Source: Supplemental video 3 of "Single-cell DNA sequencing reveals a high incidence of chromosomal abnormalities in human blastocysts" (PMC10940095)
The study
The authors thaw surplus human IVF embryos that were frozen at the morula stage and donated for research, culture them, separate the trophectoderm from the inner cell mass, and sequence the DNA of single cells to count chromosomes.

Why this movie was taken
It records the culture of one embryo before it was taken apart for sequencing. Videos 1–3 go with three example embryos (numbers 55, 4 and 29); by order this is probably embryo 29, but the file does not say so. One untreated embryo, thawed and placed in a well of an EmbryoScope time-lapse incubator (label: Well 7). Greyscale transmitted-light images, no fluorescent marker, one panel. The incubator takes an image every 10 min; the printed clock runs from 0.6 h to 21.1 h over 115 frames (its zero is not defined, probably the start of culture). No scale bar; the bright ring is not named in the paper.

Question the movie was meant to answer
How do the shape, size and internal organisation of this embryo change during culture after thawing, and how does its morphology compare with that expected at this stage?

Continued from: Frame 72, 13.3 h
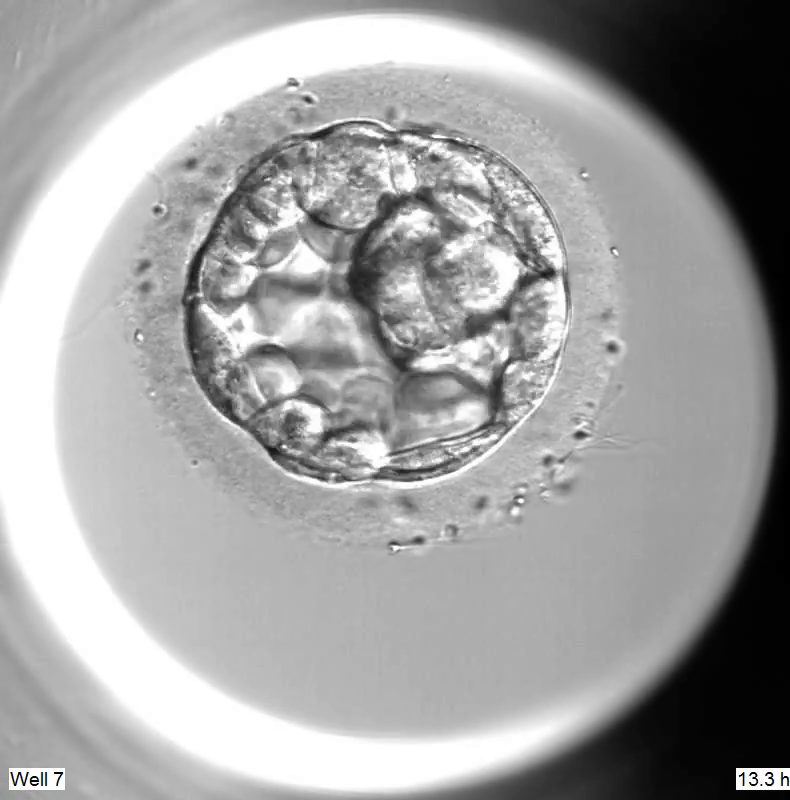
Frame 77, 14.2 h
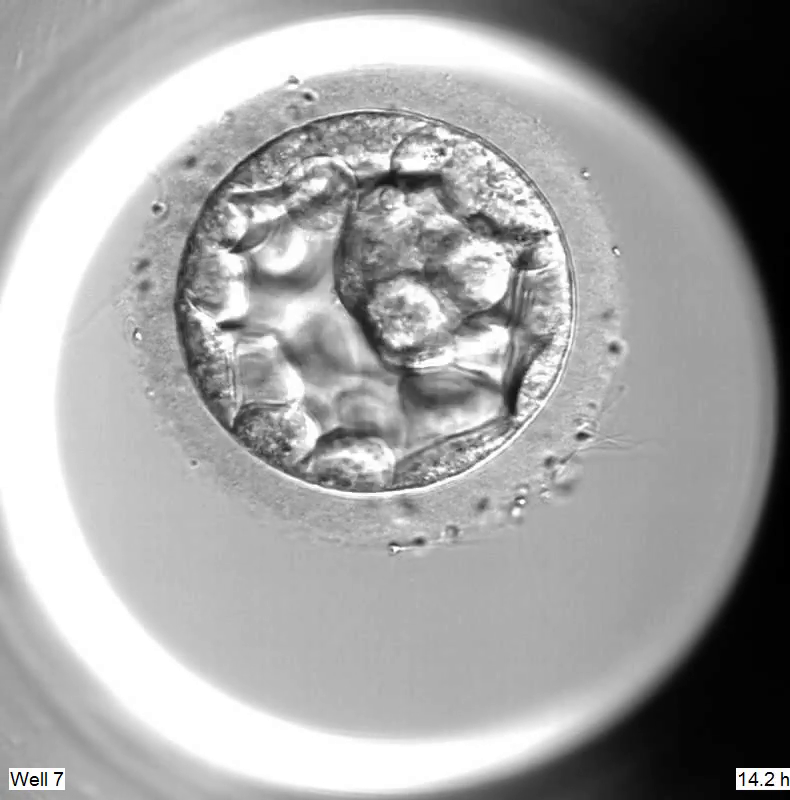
The blastocyst nearly completes its recovery from the second collapse: the trophectoderm holds fluid again and presses its wall against the zona. The embryo gains another 3–4% in diameter, reaching within about 5% of its earlier maximum, and the remaining scallops flatten by about 13.9 h into a nearly circular rim. Debris on the outer zona barely moves, so the zona's inner face is probably being compressed or stretched outward again.

Not every outer cell thins. At the pole the clear lens outside the wall is still visible at 13.7 h; by 13.9 h it has been pressed out of sight and a granular band replaces the large outer cell there, while several cells on the opposite wall still bulge into the cavity. Also at 13.9 h a rounded profile, probably a cell, bulges inward beneath this band, and it remains at 14.2 h with a softer outline. It could be a cell squeezed inward, a daughter of the large polar cell or a bleb.

The presumptive inner cell mass loosens and spreads toward the polar cells by 13.9 h, then a dark gap opens between them. One rounded cell stands out on its cavity-facing edge, possibly preparing to divide, though no division is visible.

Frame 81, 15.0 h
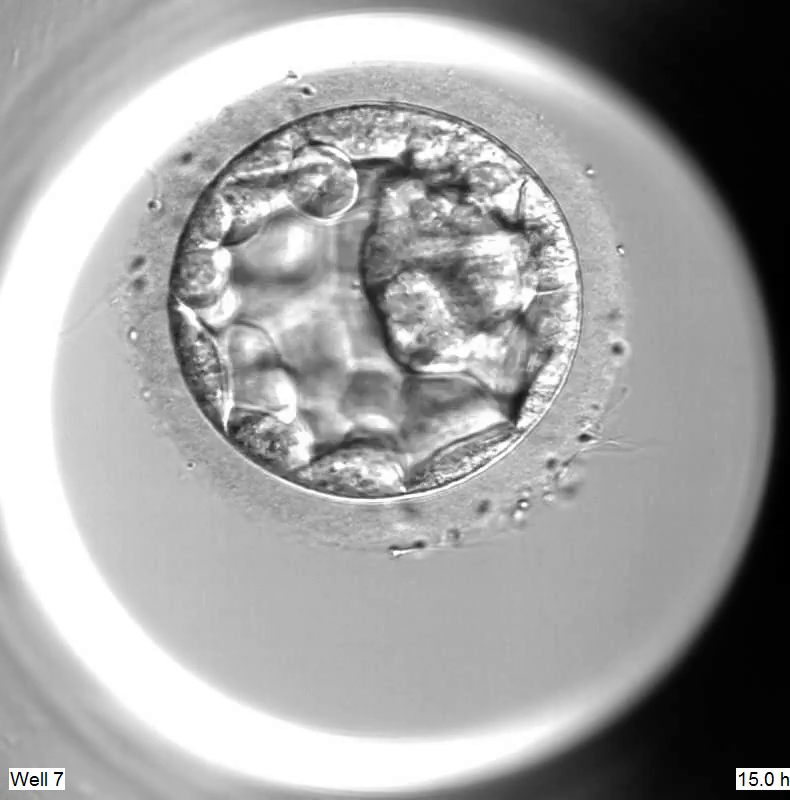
The blastocyst regains nearly the size it had before the second collapse, so the resealed trophectoderm is again adding fluid under pressure. Its diameter rises by about 3–4%, to within about 1% of its earlier maximum, and debris on the outer zona shifts slightly outward, so the zona is being stretched again, though it remains thick.

The presumptive inner cell mass moves with the flank wall. Its cavity-facing edge retreats, mostly after 14.6 h, widening the blastocoel, while its lobes pack closer to the flank and polar cells and the dark gap beside the pole narrows. Adhesion and cortical tension probably draw it in as fluid pushes from the cavity. The rounded cell on its edge elongates and blends in by 15.0 h without visible daughters, weakening the suggestion that it was about to divide.

Between the pole and the once-detached flank, the rounded profile that emerged at 13.9 h sharpens into a smooth sphere by 14.6 h and stays round through 15.0 h. Persistence for about an hour makes a brief bleb less likely; it could be a cell rounding for mitosis or losing contact with its neighbours.

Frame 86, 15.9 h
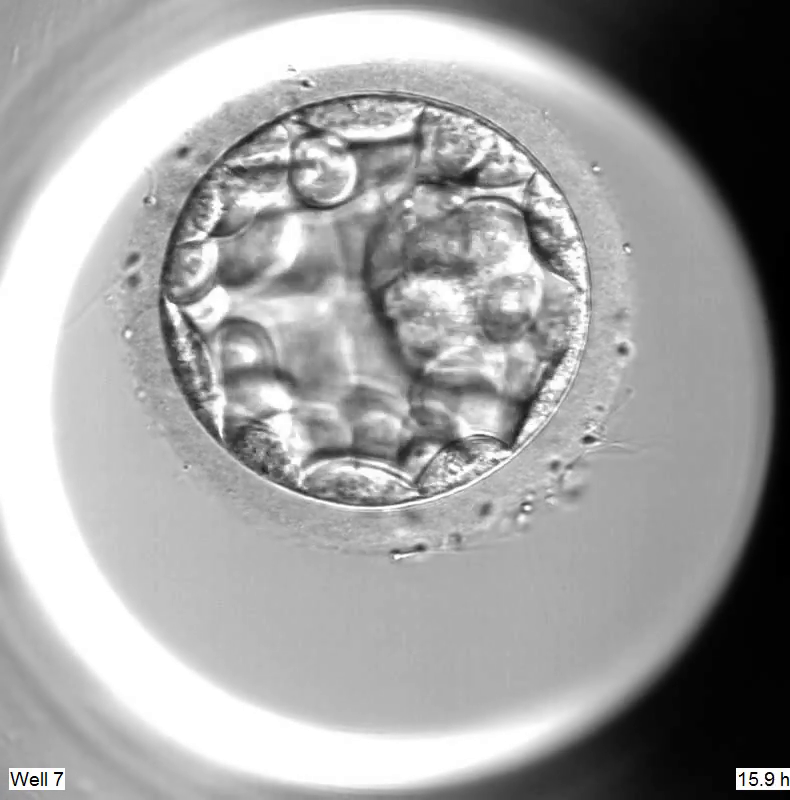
The blastocyst keeps expanding with its seal intact, and the added fluid now reaches behind the presumptive inner cell mass. Its diameter rises by about 4%, passing the maximum it had before the second collapse at around 15.3 h. Debris on the outer zona moves outward by slightly less than the embryo's edge, so the zona is being thinned slightly as well as stretched.

From about 15.2 h the cluster rounds up and clear gaps open along its polar and flank sides, crossed by fine strands that are probably remaining contacts, so its close packing there was temporary. Its outer cells thin beside these gaps as the wall stretches. Within it, a large rounded profile gives way to a smaller, sharply bounded cell near the flank by 15.7 h; division or shifting overlap could explain this.

At the cluster's base, a broad stretched cell face breaks up by 15.3 h, and a rounded knob emerges against the wall by 15.5 h, perhaps a retracting cell or bleb. The sphere across the cavity remains undivided about two hours after it emerged, weakening mitosis and favouring a rounded, poorly integrated cell.

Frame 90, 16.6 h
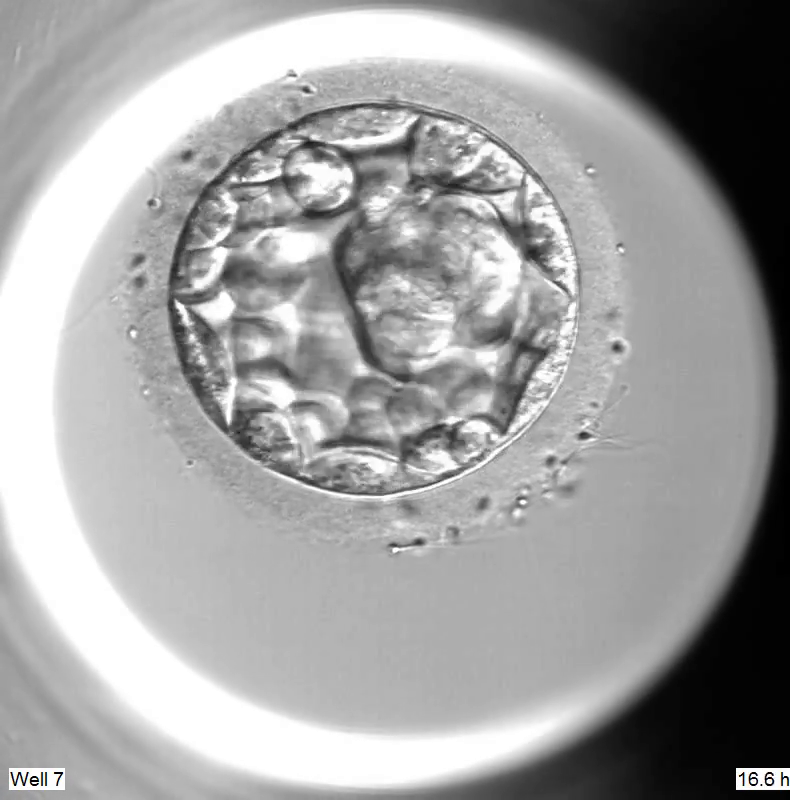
The blastocyst loses pressure in two steps while its presumptive inner cell mass compacts. Diameter holds until 16.1 h and slackens by about 1% to 16.4 h. It then drops by about 3% within the last 10 min, a total of about 5% by 16.6 h (roughly 13% of volume if near-spherical). Debris on the outer zona moves inward as the zona recoils. The rim stays circular, so this is milder than the second collapse, but the final drop is too fast for slowed pumping alone. A brief junctional leak, perhaps opened by trophectoderm contraction, probably explains it.

A domed outer cell beyond the cluster's base flattens by 16.2 h, and two smaller cells occupy its place by 16.4–16.6 h. This is a good candidate division, although no chromosomes are visible. In mouse, dividing trophectoderm can weaken the seal; the timing is suggestive only.

The cluster's internal borders fade and its cavity face smooths, probably through adhesion and cortical tension, as it bulges farther into the cavity. The sphere near it is still undivided more than two and a half hours after it emerged, further weakening mitosis.

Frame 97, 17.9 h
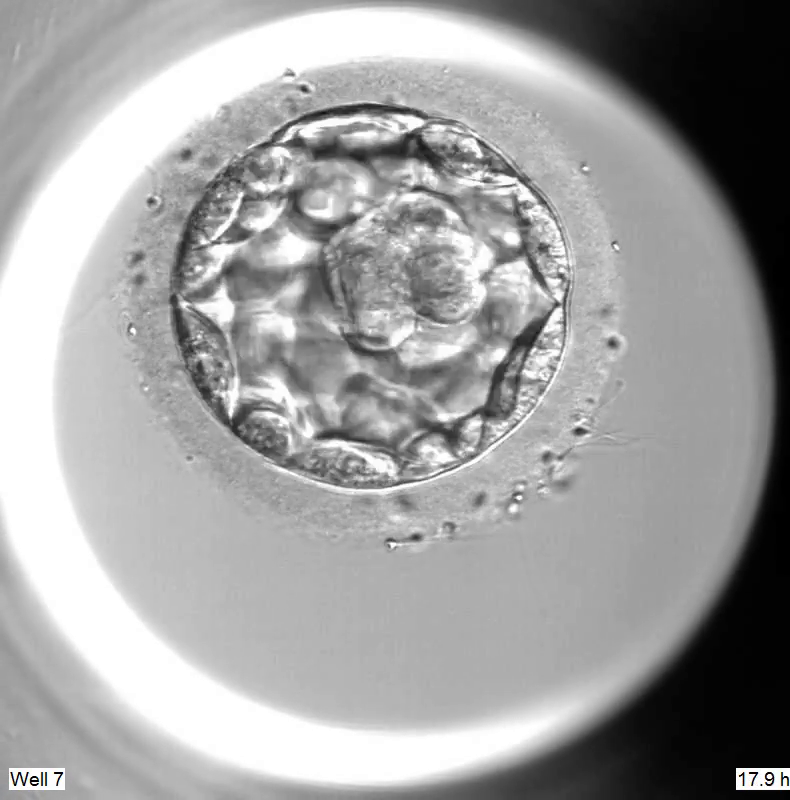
The blastocyst first recovers from its small loss, then loses fluid again, abruptly. Diameter rises steadily by about 3–4%, reaching a plateau at 17.3–17.5 h. It then falls by about 5% (roughly 15% of volume if near-spherical) within one 10-min interval and does not recover by 17.9 h. Outer cells near the pole bulge and scallop the rim, while the zona recoils slightly. This loss is smaller than the second collapse; a brief junctional opening, perhaps driven by trophectoderm contraction, probably explains it.

As tension falls, a thin clear lens with dark edges separates at the pole between the outer cells and the zona, first seen at 17.7 h. It lies where a dome or lens stood during the earlier collapses, so a poorly integrated cell may be reappearing there, though it could not be followed while the embryo was full.

The presumptive inner cell mass stays smooth until 17.0 h. By 17.5 h it has separated into several rounded cells and its tapered base has withdrawn from the wall; by 17.9 h these cells pack into a smaller cluster with clear space around it. Its compaction was therefore again reversible, probably reflecting shifting adhesion and cortical tension.

The persistent sphere loses its sharp edge from 17.5 h but remains a softer rounded profile at 17.9 h, without visible daughters; movement out of focus explains this at least as well as flattening.

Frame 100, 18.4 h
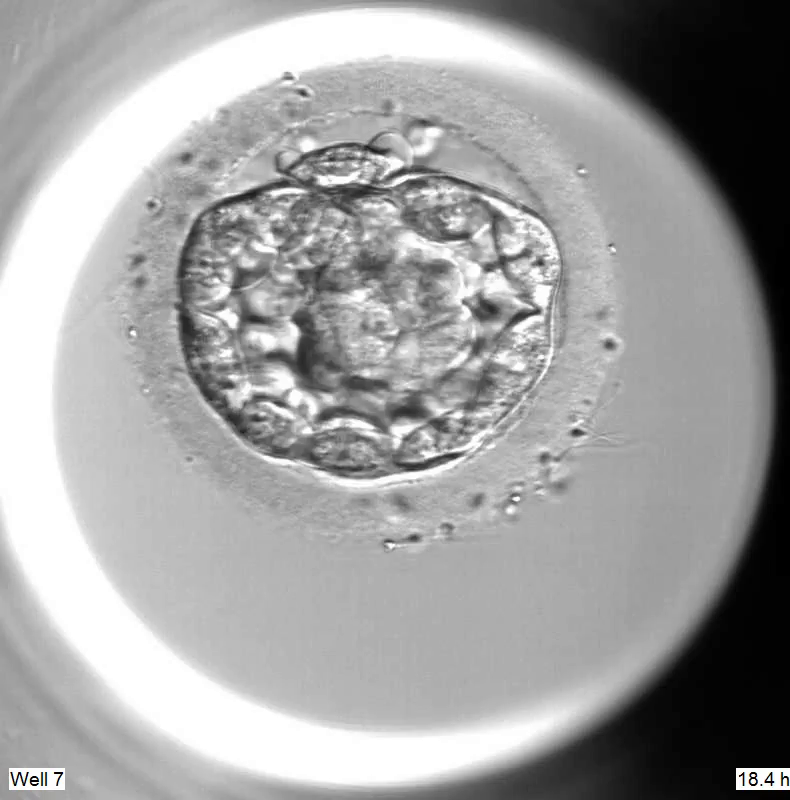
The blastocyst collapses for a third time, abruptly. Its size holds from 17.9 to 18.2 h, then within one 10-min interval it narrows by about 3–4% and loses roughly 15% along the polar axis, excluding the polar cell. That is about a fifth of its volume if its depth shrank like its width. Fluid probably escaped through opened junctions; the earlier slackening may have been a smaller leak or contraction. The wall now detaches most at the pole, whereas in the second collapse detachment centred on the flank away from the cluster, so a single fixed weak spot is less likely, though detachment need not mark the leak. The zona recoils only slightly.

The polar cell is left outside the retracting epithelium as a granular, lens-shaped cap, flanked by clear spheres that are probably blebs. This supports an excluded or poorly integrated cell, rather than one that had joined the trophectoderm as its earlier spreading might suggest.

Trophectoderm cells thicken as tension falls, narrowing the cavity to crevices. The presumptive inner cell mass, whose rounded cells had begun to blend by 18.2 h, becomes a broad, crowded mass, probably partly through overlap.

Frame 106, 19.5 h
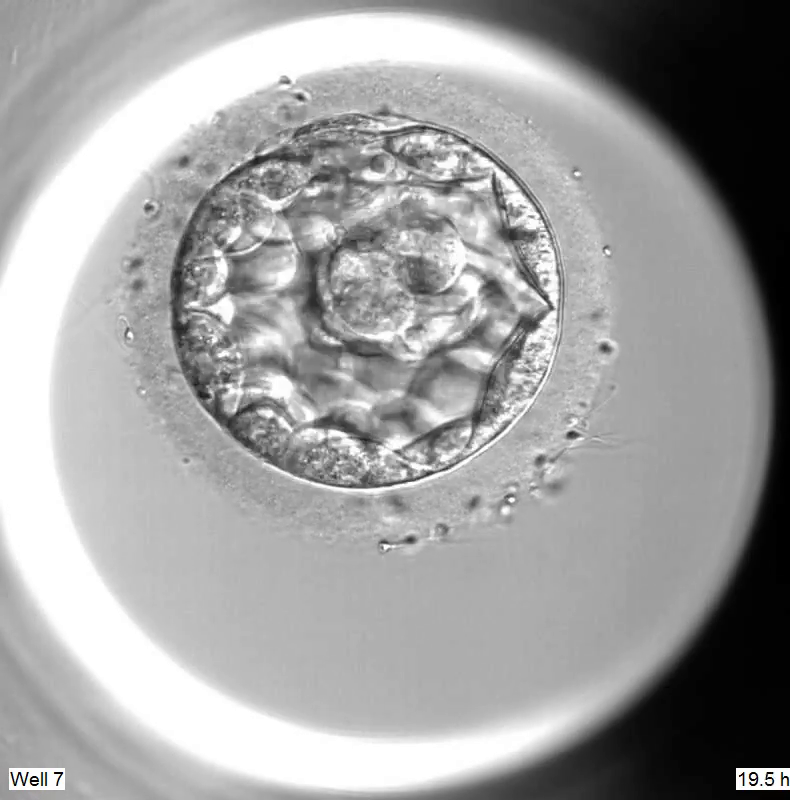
The blastocyst has resealed for a third time and is refilling, so this collapse too was a reversible leak. Recovery is already visible at 18.6 h and continues steadily. By 19.5 h the embryo has regained about 2–3% in width and roughly 15–20% along the polar axis, excluding the polar cell, and is close to its earlier size. The zona shows no clear stretch.

The advancing epithelium presses the polar cell against the zona. Its clear blebs shrink by 18.9–19.1 h, and it becomes a thin cap, probably flattened passively, so its spreading need not mean it has joined the trophectoderm.

Trophectoderm stretches unevenly: cells on one flank thin into sharp-edged plates meeting at a pointed junction, while cells opposite stay thick and granular. The presumptive inner cell mass shows several rounded lobes until 19.1 h, then gathers into a smaller cluster with two prominent rounded profiles, largely surrounded by clear space. Strands still reach the thinned flank, probably as remaining contacts, although depth is uncertain.

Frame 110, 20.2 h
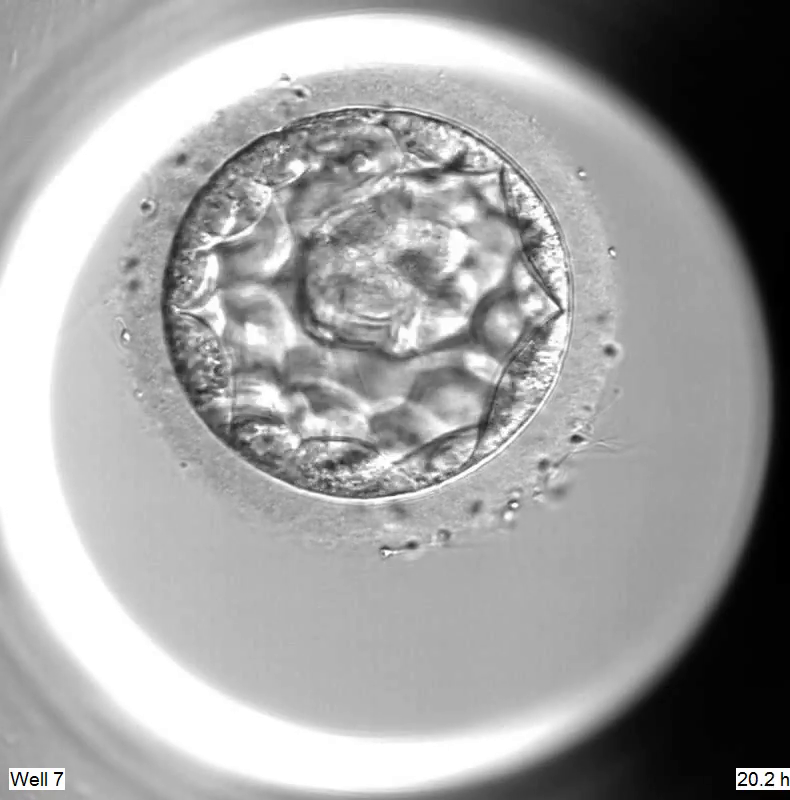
The blastocyst completes its third recovery and continues expanding, so its resealed trophectoderm is again holding fluid under pressure. The embryo grows steadily by about 4% in width and 5% along the polar axis. Debris on the outer zona moves outward on most sides, but less than the embryo's edge, so the zona is now being stretched and slightly thinned again, though it remains thick.

The polar cap can no longer be told apart from the granular band along the rim by 19.8–20.0 h. It is probably pressed flat by the wall, although late integration cannot be excluded. Outer cells opposite the pole flatten by 20.2 h, while those on the flank facing the thinned plates still bulge between pointed junctions.

The presumptive inner cell mass recompacts: its two rounded profiles blur from 19.7 h into one broader mass with a sharp, smooth cavity-facing border, probably through renewed adhesion and cortical tension. A rounded, clear profile appears between it and the thinned flank from 19.8 h; it could be a cell, a bleb or a fluid pocket.

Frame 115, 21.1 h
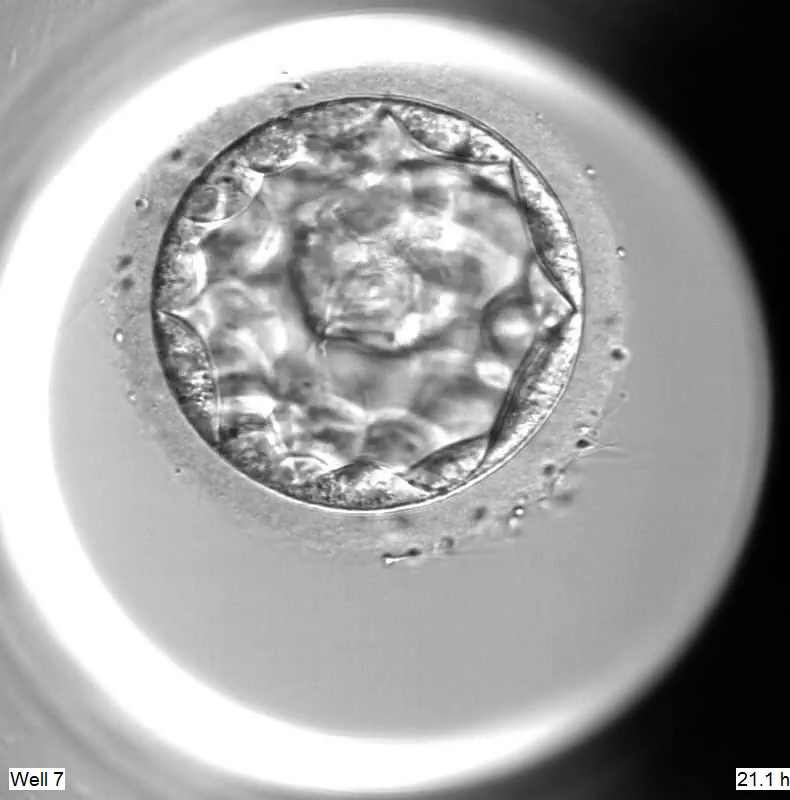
The blastocyst ends the recording in steady expansion, with its trophectoderm holding pressure. Its diameter grows another 5–6% (about 17% in volume if near-spherical). Debris on the outer zona moves outward by less than the embryo's edge, so the zona is stretching and thinning, though it remains thick and unbreached.

The granular band at the pole resolves from about 20.7 h into outer cells meeting at a pointed junction, and neighbouring cells flatten, probably as wall tension rises. The excluded polar cell cannot be identified, so its fate is unresolved.

The presumptive inner cell mass stays compact and smooth-faced. A fine strand reaches from its corner toward the wall by 20.7 h and is only a short stub by 21.1 h, probably a stretched contact or cytoplasmic string. The clear profile beside the flank persists, making a brief bleb less likely.

By 21.1 h the embryo resembles a full, expanding blastocyst, having recovered from three collapses; its appearance cannot reveal its chromosomes.

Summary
Trophectoderm inflates a blastocyst by pumping ions inward. Water follows, tight junctions retain it, and the stretched cells and zona resist the pressure. These mechanisms are known from other work; the movie shows only their effects. The thawed, partly compacted morula loosened by 3.2 h and opened scattered fluid spaces from about 4.0–5.2 h. It formed a continuous rim by 7.0 h, and its main cavity appeared more unified around 10.5 h. A presumptive inner cell mass gathered and settled off-centre by 11.9 h.

Expansion came in cycles. The embryo collapsed at 7.4–7.6, 12.8 and 18.4 h, with smaller but also abrupt losses at 16.6 and 17.7 h. It later refilled after every collapse, so its leaks were reversible. By 21.1 h it was about 30% wider than at 0.6 h, roughly double the volume if near-spherical, and about level with its earlier peak near 16 h. Its zona was moderately stretched and thinned but unbreached. The inner cluster repeatedly loosened and recompacted, ending compact and smooth-faced.

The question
The movie answers the question partly. Changes in shape and size are clear: a granular morula (0.6 h) becomes a cavitated early blastocyst (7.0–8.8 h), then a large-cavity blastocyst with a continuous wall and an inner cluster (16.6 and 21.1 h). The end state broadly matches a full, expanding blastocyst; elsewhere, about two thirds of slow-growing human morulas formed blastocysts a day after thawing (PMC6821030). The collapses (7.6, 12.8 and 18.4 h) and excluded polar cell depart from smooth expansion. Collapse is nevertheless common in cultured human blastocysts, in about 37% of pooled cases, although thresholds differ (PMC10546075). The largest losses here, about a fifth of the volume, fall below the frequent 50% criterion. The two companion embryos also shrank and refilled, so collapse does not single this one out.

Internal organisation is less certain, because transmitted light cannot prove lineage, depth or cell number. Without a scale bar, embryo age or a reference group of known normal embryos, normal timing cannot be judged. Repeated collapse is associated with aneuploidy in large series (PMC11247853), but this embryo's chromosome content cannot be seen.

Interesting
1. The three largest collapses came about 5–6 h apart, but two smaller drops fell between the last two, so a regular rhythm is doubtful. Detachment centred on different, partly overlapping regions. Collapses began at different sizes, the third from a smaller size than the second, arguing against a fixed size limit. Pressure, contraction or division may transiently open junctions. Confidence: high in the collapses, low in cause or rhythm. Test: image membrane, chromatin and tight-junction reporters with a fluid tracer, and mildly inhibit myosin.

2. A dome or lens at the pole flattened during filling and reappeared with fluid loss: at 7.6 h, as a thin crescent at 12.8 h, and clearly outside the epithelium from 17.7 to 18.4 h. Its similar place suggests one excluded or poorly integrated cell, but it was lost from view between episodes and changed from clear to granular, so more than one cell or bleb is possible. Thaw damage, failed polarity or chromosome error could cause exclusion. Confidence: high in exclusion at 18.4 h, moderate in one cell throughout, low in cause. Test: label that cell and stain polarity and junction proteins, then sequence it separately.

3. A rounded body emerged beside the cavity at 13.9 h, became a smooth sphere by 14.6 h and showed no division to about 17.5 h, then lost its sharp edge. It may be a poorly integrated, arrested or dying cell. Confidence: moderate in persistence, low in identity. Test: three-dimensional imaging with chromatin and caspase reporters.

